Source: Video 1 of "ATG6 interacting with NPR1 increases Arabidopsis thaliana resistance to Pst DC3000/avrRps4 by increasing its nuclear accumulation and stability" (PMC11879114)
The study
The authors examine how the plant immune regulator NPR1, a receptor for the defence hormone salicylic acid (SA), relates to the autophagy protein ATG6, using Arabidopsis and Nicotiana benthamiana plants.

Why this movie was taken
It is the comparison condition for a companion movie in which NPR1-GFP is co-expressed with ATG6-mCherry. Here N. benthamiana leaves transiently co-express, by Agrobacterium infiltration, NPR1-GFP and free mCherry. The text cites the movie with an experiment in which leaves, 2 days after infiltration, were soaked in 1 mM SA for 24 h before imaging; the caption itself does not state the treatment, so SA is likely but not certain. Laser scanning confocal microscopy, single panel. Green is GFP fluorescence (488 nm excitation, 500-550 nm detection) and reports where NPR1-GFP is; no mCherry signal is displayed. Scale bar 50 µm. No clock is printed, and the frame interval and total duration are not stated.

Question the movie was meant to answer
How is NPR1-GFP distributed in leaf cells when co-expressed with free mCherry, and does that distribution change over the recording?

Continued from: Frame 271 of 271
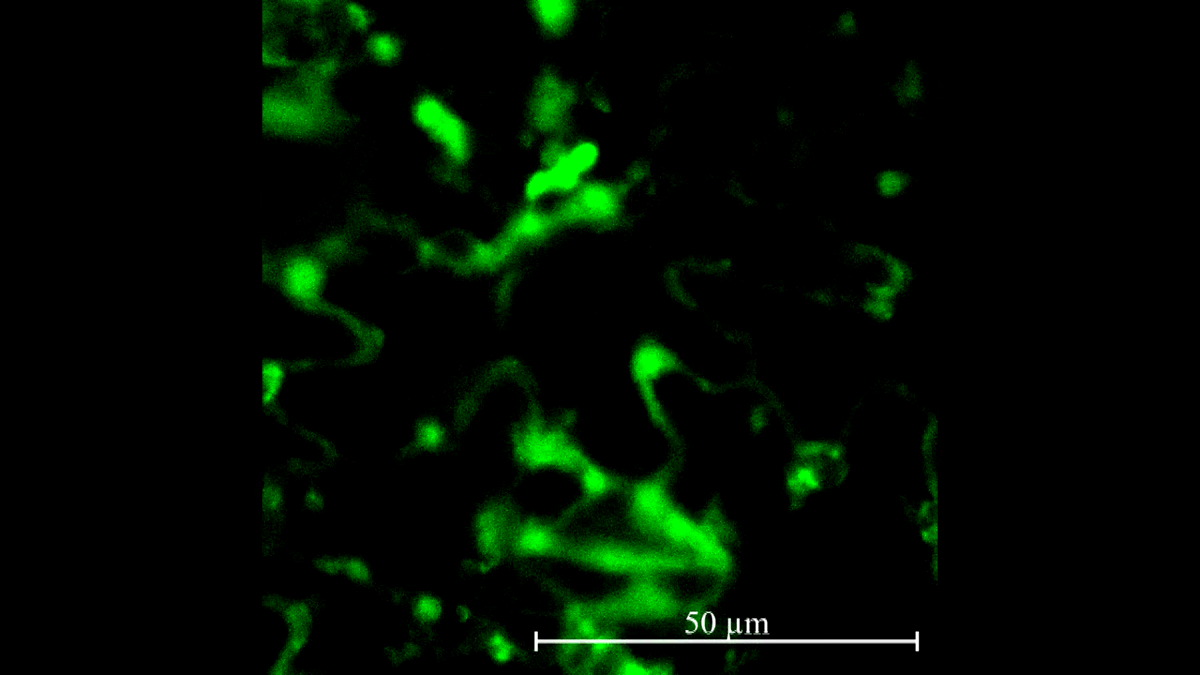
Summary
These leaf epidermal cells hold NPR1-GFP mainly in the thin cytoplasm between vacuole and wall. From other work, SA shifts NPR1 from cytoplasmic oligomers toward the nucleus, where it activates defence genes, and can also gather it into cytoplasmic and nuclear condensates (PMC11540436). At frame 1, NPR1-GFP traces the lobed margins, fills thick strands and their junctions, and is concentrated in rounded bodies and two intense rods. Expression differs between cells. The rods and thick strands remain through frame 271.

The recording holds only ten distinct scans, each shown for about 30 frames, at unstated intervals. Across them most local changes run smoothly one way. The strand bordering the large vacuole loses about two thirds of its signal and the margins of weak cells more than half, while several small bodies and the bright patch of the ring-like compartment strengthen. A side branch beneath the upper strand is near background until frame 61, rises to 181, dips by a third at 211 and is sharpest at 271. Nothing streams. The companion recording plainly steps through tissue depth, so these scans too are probably closely spaced focal planes or a time series with slow focus drift.

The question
The movie answers where better than whether it changes. With free mCherry, NPR1-GFP is mainly cytoplasmic, with strong local concentration in bodies and rods, in all ten scans. I see no nuclear influx: the dark part of the ring-like compartment stays equally dark, and no large assembly forms, fuses or dissolves. But if the scans differ mainly in depth, this constancy is not evidence of stability over time. Without a nuclear marker, a steady nuclear pool cannot be excluded, and some bright bodies could even be nuclei. SA treatment is uncertain. The companion field with ATG6-mCherry shows many more small puncta, but one field per condition at unmatched depths cannot assign that to ATG6.

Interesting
1. The two rods, about 10 µm long, stay in place but do not stay identical: the brightest part of one shortens by about a fifth while the other's lengthens by nearly a tenth. Tilted rods cut at successive depths would do this. They could be solid-like NPR1 assemblies, overexpression aggregates, anchored cytoplasm or flattened nuclei seen edge-on. A nuclear stain, photobleaching recovery and a free-GFP control would separate these.

2. Small bodies sharpen steadily: one beside the wall near the ring-like compartment, a crescent among the lower isolated bodies and a pair at the field's edge (about two- to sixfold from frame 1 to 271). They most likely enter focus; new condensates or autophagic structures remain possible, with low confidence. Timed z-stacks with an ATG8 marker, with and without SA, would test this.

3. Thin cytoplasm fades in some places while an arched strand broadens and brightens elsewhere. Bleaching alone cannot do both, though thick strands losing about 14% suggest it may contribute. Refocusing fits best, with moderate confidence; slow rearrangement is the alternative. In other work, organelles in these leaf cells average about 1 µm per second, although many barely move (PMC4591342). A time series at one fixed plane, with free mCherry displayed, would show whether the cytoplasm is truly still.

